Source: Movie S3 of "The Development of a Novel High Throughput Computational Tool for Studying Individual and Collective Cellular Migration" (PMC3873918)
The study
The authors built Pathfinder, software that tracks fluorescent nuclei in time-lapse movies and reports each cell's speed, direction and changes of direction. They test it on cultured human cells given growth factors, at low density, in confluent monolayers and in sheets with a free edge.

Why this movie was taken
It is the sheet-with-an-edge experiment. HaCaT cells (a human keratinocyte line) stably express mCherry-histone H2B, which marks nuclei, shown here in white. Cells were plated densely for 3 h, then half of the partly attached cells were removed with a pipette tip, leaving a sheet beside a cleared area. Left panel: mock treatment; right panel: EGF (100 nM). Wide-field fluorescence, 10x, 37°C, one frame every 7 min. The printed clock runs from 18:00 to 35:23 (h:min), probably time after treatment, though the caption does not say. No scale bar.

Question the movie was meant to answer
How do cells in the sheet move with and without EGF, and does their movement depend on time and on distance from the sheet's edge?

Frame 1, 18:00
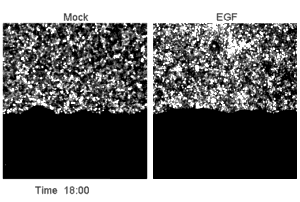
These HaCaT keratinocytes form a crowded epithelial sheet facing bare substrate, the arrangement epidermis adopts when it must cover a wound. Keratinocytes in such sheets are known to be coupled by E-cadherin junctions and desmosomes and to grip the substrate through integrins. Cells at a free edge lose contact with neighbours on one side, extend lamellipodia into the space and pull on the cells behind, so motion can spread inward. EGF binds EGFR and, through ERK, PI3K and Rac signalling, promotes protrusion, adhesion turnover and looser junctions; it can also drive division. The experiment asks whether that signal makes cells faster, better directed, or recruits rows deeper in the sheet.

At 18:00 both sheets are densely packed and end in a fairly even border with only shallow bays and bulges. No leader-like fingers project, and the cleared area holds essentially no nuclei. The brighter, merged patches in the EGF sheet are probably crowded or overlapping cells, although H2B expression also varies. If the clock counts from treatment, 18 h of EGF has not yet given this edge a distinct shape, but one frame cannot show how far either border has already moved. H2B marks only nuclei, so lamellipodia may extend unseen beyond the front row.

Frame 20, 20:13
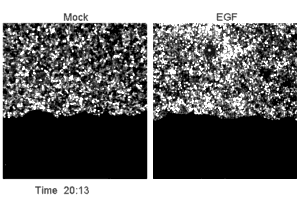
EGF is already carrying the keratinocyte sheet forward more than twice as fast as the mock sheet, as two unbroken fronts advance into the cleared area. A speck on the mock substrate stays put, so the mock advance is cell migration rather than stage drift. Mock cells begin to fill the shallow bay in their border, and no nuclei break away on either side, which suggests that junctions still hold the front rows together.

Depth separates the two sheets. Mock cells halfway back through the visible sheet move little more than a third as far as those just behind the edge, and the deepest rows hardly move, so the front rows are spreading away from a nearly still interior. EGF cells move at every depth, but not all straight ahead. Front rows head mainly for the edge, whereas rear rows on one flank, and the isolated nucleus in its dark clearing, slide along the sheet farther than they advance. Such shear means the EGF interior is crawling actively, not simply being towed by the front. In other confluent keratinocyte sheets, EGFR-dependent coordinated migration arises without any wound edge (PMC6131553).

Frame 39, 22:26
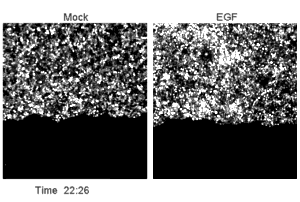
EGF keeps the keratinocyte front advancing more than twice as fast as the mock front, at much the same steady pace as before and without scattering, probably through stronger protrusion and faster adhesion turnover while cell-cell adhesion remains.

In the mock border, cells go on filling the original shallow bay. Beside it a small group of nuclei pushes out as a narrow tip, gaining about three times as much ground as the stretch on its other side, so a second, new recess starts to form there. The group may include a leader cell, but nuclei alone cannot identify one. The mock interior now takes part a little more, with cells halfway back covering about half the distance of the front rows and the deepest rows about a quarter.

EGF cells still move at all depths. The sparse mid-depth patch goes toward the edge at least as far as the border. The isolated nucleus farther back covers only about three-quarters of that distance and keeps sliding sideways, as does the bright cluster beside it. Rear rows on that flank still travel farther along the sheet than toward its edge, so the deep cells are moving together but are not yet aligned with the front.

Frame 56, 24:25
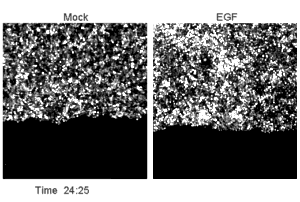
EGF now drives the keratinocyte sheet forward more than three times as fast as the mock sheet, because the EGF front has sped up while the mock front creeps. Much of the mock gain is where cells go on filling the original bay, while the recess on the other side of the small tip hardly advances. Both fronts remain unbroken.

The main change is deep in the EGF sheet. Sideways sliding of the rear rows has almost stopped, and cells on both flanks and at all visible depths now head for the edge at nearly the same speed. The isolated nucleus and the bright cluster beside it advance about as far as the border. The sheet has become aligned and moves almost as a block. In other confluent, serum-starved HaCaT sheets, high-dose EGF is known to start this kind of long-range coordinated flow after a delay of several hours (PMC12866692). Here junctional pull from the edge, alignment among neighbours and EGFR-driven crawling in the interior probably all contribute, and nuclear tracks alone cannot separate them.

Mock motion still falls with depth, with the deepest rows covering only about a quarter of the front rows' distance.

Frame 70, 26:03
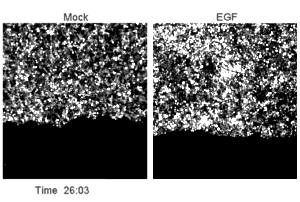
EGF keeps the keratinocyte sheet advancing more than three times as fast as the mock sheet, and no nuclei detach from either front. The original mock bay has now filled. The small tip beside it and the cells that filled the bay gain about four times as much ground as the stretch on the tip's other side, so the newer recess there deepens. Local differences in protrusion, adhesion or backward pull from neighbours could cause this, but no leader cell can be identified from the nuclei.

In the EGF sheet, a bright group just behind the border keeps pace with it, and rows at every depth advance at nearly the same speed. The rear rows, including the deep isolated nucleus and the bright cluster, now drift sideways again, this time in the opposite direction to their earlier slide, while the front rows move almost straight ahead. A shared drift that reverses over a few hours suggests a slow swirl of coupled cells in the interior, laid over the common forward flow, rather than one wandering cell. Mock cells show no such swirl, and their forward movement still fades with depth.

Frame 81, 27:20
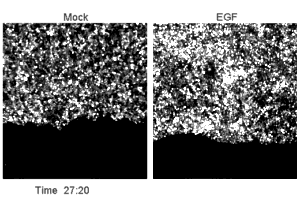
EGF keeps the keratinocyte sheet well ahead of the mock sheet, but its front is no longer moving evenly. Cells along the central and far side of the EGF border gain nearly twice as much ground as those in its shallow bay, so the bay deepens. The border stays unbroken, so this is coupled cells advancing at different local speeds rather than scattering. The fastest stretch includes the dim, finely spaced nuclei noted earlier, perhaps cells that are spreading and pulling harder. The mock front creeps: its bulge moves slightly ahead while its bay barely advances.

Behind the EGF front, the isolated nucleus and bright cluster still move toward the edge, faster than the bay but slower than the leading stretch. Whether deep cells appear to lag therefore depends on which part of the border they are compared with. Uneven traction or crowding could produce these differences, and nuclear positions cannot tell them apart.

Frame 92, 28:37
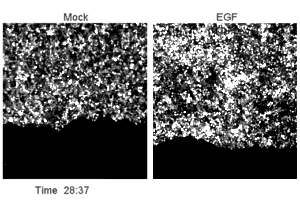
EGF keeps the keratinocytes advancing while the mock sheet slows further: the EGF front gains nearly six times as much ground. The mock tip inches ahead and the recess beside it barely moves. Only the first mock rows still creep forward, and cells halfway back hardly shift, so without added EGF most of this sheet is now close to still.

EGF cells on both flanks of the shallow bay outpace those inside it, so it deepens further. The border stays unbroken, which suggests that junctions let neighbours move at different speeds without separating. Uneven traction, or a stiffer or more crowded stretch behind the bay, could explain the lag.

Deep in the EGF sheet, the bright cluster and the dark clearing move toward the edge farther than the bay does, close to the pace of the leading stretches, while still drifting slightly sideways. Cells behind the bay are therefore closing on its slow margin, which would crowd the rows there. The isolated nucleus dims against the side of its clearing, but the clearing stays open.

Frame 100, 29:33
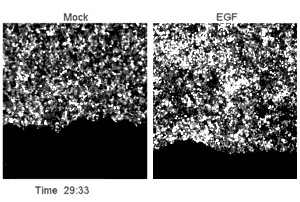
EGF keeps the keratinocyte sheet moving as one coupled layer about five times as fast as the mock sheet. The leading stretch of its border gains roughly a third more ground than the shallow bay, so the bay deepens a little more and its wall toward the leading stretch steepens. No nuclei detach there, so cell-cell adhesion is probably still holding fast and slow neighbours together.

Many rows behind the EGF border, the dark clearing and the bright cluster beside it travel forward about as far as the bay, with their sideways drift nearly gone. Their spacing barely changes, as expected if junctions carry these cells along as a block, though EGF may also make each of them crawl. The mid-depth gaps persist without clear widening, so there is no evidence that the sheet is thinning.

The mock border only creeps, its recess nearly still, and cells a few rows behind it scarcely move. The sustained advance at depth is therefore found only in the EGF sheet, although one field per condition cannot exclude other differences between the two.

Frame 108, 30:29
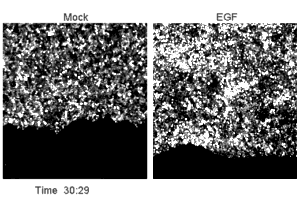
EGF keeps the keratinocytes advancing as an unbroken layer, but the pattern of speeds along the edge has shifted. Cells in the shallow bay now gain about as much ground as the formerly leading stretch, so the bay stops deepening on that side. The opposite flank moves fastest, making the bay deeper there. Fast stretches are therefore not fixed leaders. Local traction, crowding or pull from neighbours probably changes over hours, although nuclei cannot show which.

Far behind the EGF border, the dark clearing and the bright cluster beside it move toward the edge about as far as the bay and the central front, with little change in their spacing. This again fits coupled movement over many rows, whether cells are pulled through junctions, crawl under EGFR signalling, or both.

The mock front only creeps: its bulge edges forward and its bay is almost still. No nuclei detach from either sheet.

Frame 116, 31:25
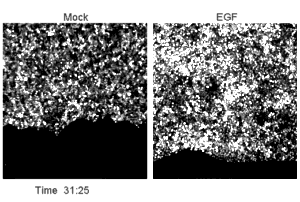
EGF now carries the keratinocyte front forward more evenly, and cells in the shallow bay have stopped lagging: they gain slightly more ground than the central stretch and almost as much as the flank that led in the last interval. That flank is still marginally fastest. The bay therefore grows no deeper on that side and begins to shallow against the centre, which supports speed differences being temporary rather than fixed leader positions. Pull between neighbours through junctions could even out such differences, but nuclei cannot show forces.

Deep in the EGF sheet, the dark clearing, the bright cluster beside it and a bright patch still farther back all move steadily toward the edge and keep their spacing. They cover about three-quarters to four-fifths of the border's distance, so movement extends through many rows with a mild falloff behind the front, probably combining junctional coupling with EGFR-driven crawling.

The mock sheet gains only about a ninth as much ground, mostly at its tip. Both fronts stay unbroken, so EGF is still adding speed without visible scattering.

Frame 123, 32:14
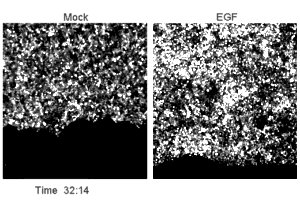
EGF-treated keratinocytes are filling the shallow bay in their border: cells there now gain about half again as much ground as the central and far-side front, so the bay flattens. The earlier laggards have become the faster stretch, which strengthens the view that no part of this edge is a fixed leader. In other epithelia, stretches of margin that curve back into the sheet advance faster than stretches that bulge out, helped by a contractile actomyosin cable along the edge (PMC4510701). That could act here, as could relief of crowding in the bright, densely packed rows just behind the bay, but nuclei cannot tell these apart.

Far back in the EGF sheet, the dark clearing, a bright nucleus at its edge and the cluster beside it keep moving toward the border together. They nearly match the central front but cover only about two-thirds of the bay's distance. Cells near the bay are therefore moving away from these rows, probably by local stretching.

The mock front barely creeps, and neither sheet visibly sheds cells.

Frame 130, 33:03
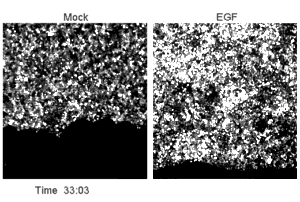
EGF-treated keratinocytes keep drawing their shallow bay forward: cells there gain about half again as much ground as the central and far-side front, so the border straightens further. The bay has now outpaced the centre for several intervals, so this is a sustained catch-up. It is probably driven by pull from the flanks, tension along the concave margin, or release of the crowded rows behind it. Nuclei cannot separate these, but loss of the lag after hours of deepening shows that the slow cells were not permanently poor migrators.

Far behind the EGF front, the dark clearing and the bright cluster beside it move toward the edge together, roughly keeping pace with the central front but falling behind the bay. The rear of the dense group behind the bay also advances less than its leading margin, supporting local stretching there rather than uniform thinning of the sheet.

The mock border scarcely moves apart from its narrow tip, where a few loosely spaced nuclei still edge forward while the recess beside them stands still. Neither sheet visibly sheds cells.

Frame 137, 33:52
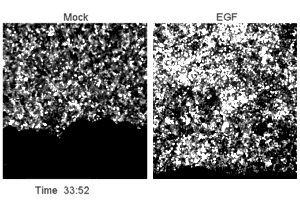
EGF-treated keratinocytes go on closing their shallow bay: cells there still gain about half again as much ground as those on the central front, so the border straightens further and only a shallow bay remains. The catch-up has therefore not stalled as the margin flattened. Whatever favours the bay, whether margin tension, pull from neighbours or release of crowding behind it, is still acting, and nuclei cannot distinguish these.

Behind the front, the nucleus in the dark clearing, the dense cluster, the sparse far-side patch and a bright patch deeper still all move toward the edge with little sideways drift, each covering about as much ground as the central front. The interior is thus moving as a nearly rigid block, with stretching confined to the rows near the bay. This fits coupled migration with EGFR-driven crawling. Gaps look darker, but nuclear signal has dimmed across the EGF sheet, so contrast alone does not show thinning.

The mock front barely moves, and neither sheet visibly sheds cells.

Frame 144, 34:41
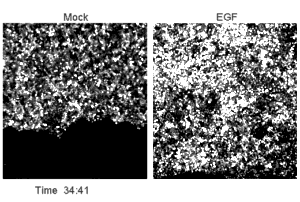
EGF-treated keratinocytes are still advancing, and their shallow bay moves clearly toward the remaining bare strip while staying joined to its flanks. The central and far-side front now nearly reaches the limit of the field, so its gain can no longer be compared fairly with the bay's, and any cells ahead of it would go unseen.

Behind the front, the nucleus inside the dark clearing, the dense cluster beside it and the sparse far-side patch all move toward the edge by nearly equal amounts, about two-thirds of the bay's gain, and a patch farther back moves only slightly less. The interior therefore keeps flowing forward as a block, while rows near the bay draw away from it by local stretching. The far-side gap persists, but fluctuating signal still prevents a firm claim of thinning.

The mock border creeps and keeps its narrow tip and recess, with almost no movement a few rows behind the edge. The sustained deep flow remains linked to EGF and probably reflects continuing EGFR-driven crawling combined with junctional coupling, which nuclei alone cannot separate.

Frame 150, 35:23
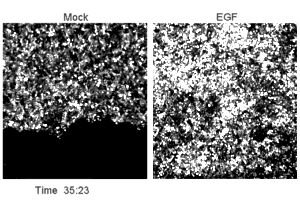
EGF-treated keratinocytes keep advancing to the end, and cells in the shallow bay now cover most of the last bare strip in view. The rest of the front has reached the field limit, so what remains of the bay cannot show whether the edge is straightening, nor whether any cells have scattered beyond it.

Behind the bay, the nucleus inside the dark clearing, the dense cluster beside it, the far-side gap and a patch deeper still all shift toward the edge by similar amounts. Migration therefore still reaches right through the visible sheet at nearly one speed, as expected if neighbours are coupled and EGFR signalling keeps the interior crawling.

The mock front creeps, keeping its narrow tip and recess. Over the movie, the EGF front sped up to nearly twice its starting pace while the mock front slowed to about half of its own. EGF cells far from the edge travelled about nine-tenths as far as those just behind it, whereas deep mock cells travelled only about a fifth as far. EGF therefore recruited the interior as well as speeding the edge, probably through continued protrusion, adhesion turnover and coupling between neighbours.

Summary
HaCaT keratinocytes migrate here as a sheet. Front cells are thought to crawl by integrin-based traction while junctions couple them to the rows behind, and EGF acts through EGFR to raise motility. At 18:00 both sheets are dense, with similar, nearly even borders. By 26:03 the EGF border has gained nearly three times as much ground as the mock border. The original mock bay has filled, and a narrow tip has formed beside a new recess.

The EGF interior is active from the start. Rear rows first slide along the sheet (18:00 to 22:26), then align with the front by 24:25. From 26:03 to 33:03 the EGF border gains about four times as much ground as the mock border. The EGF bay lags until about 29:33, then catches up. By 35:23 the EGF sheet almost fills the view, while the mock border creeps.

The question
The movie answers it for these two fields. EGF cells advance farther (18:00 against 35:23). Movement depends on time in opposite ways: the EGF front nearly doubles its speed, while the mock front slows to about half.

Movement also depends on distance from the edge, strongly without EGF and weakly with it. From just behind the edge to four-fifths of the way back through the visible sheet, total displacement falls by about 80% in the mock sheet but only about 10% with EGF. The first mock rows spread by about a quarter, whereas EGF front rows keep their average spacing. Mock cells thus gain ground mainly by spreading at the edge, EGF cells by moving the whole sheet. These are movements of small groups of nuclei, not single-cell tracks, and one field per condition gives no replication. The EGF panel has no fixed mark, but its unequal flow across the sheet cannot be stage drift alone.

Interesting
1. EGF rear rows slide sideways faster than they advance, then turn toward the edge by 24:25, drift back the other way for some hours, and then run straight. This suggests EGF switches on crawling throughout and direction is agreed later. EGF is known to start delayed, long-range flow in HaCaT sheets without needing an edge (PMC12866692). The movement is clear; the cause is a guess. Traction maps, junction or connexin blockade, and EGF-treated sheets with and without an edge could test it.

2. The EGF bay lags, then catches up (29:33 to 33:03), while the mock recess stays. In other epithelia, receding margins advance faster than protruding ones (PMC4510701). Perhaps that rule straightens an edge only when mobile cells follow behind. Confidence is low, from one edge each. Actomyosin imaging and laser cuts along both margins could test it.

3. The EGF sheet covers much new ground yet stays densely nucleated. Deep rows move almost as far as the front, so inflow from behind the field supplies most of the cover. Division or layering may add to it; brightness saturates and cannot decide. Wider fields, EdU labelling, mitotic blockade and confocal sections would separate these sources.

4. The mock tip pushes on with a few loosely spaced nuclei while cells beside it stall (22:26 to 35:23). This may be a weak leader-led finger. Membrane and actin imaging, tip-cell ablation and an EGF dose series with replicates could test it.

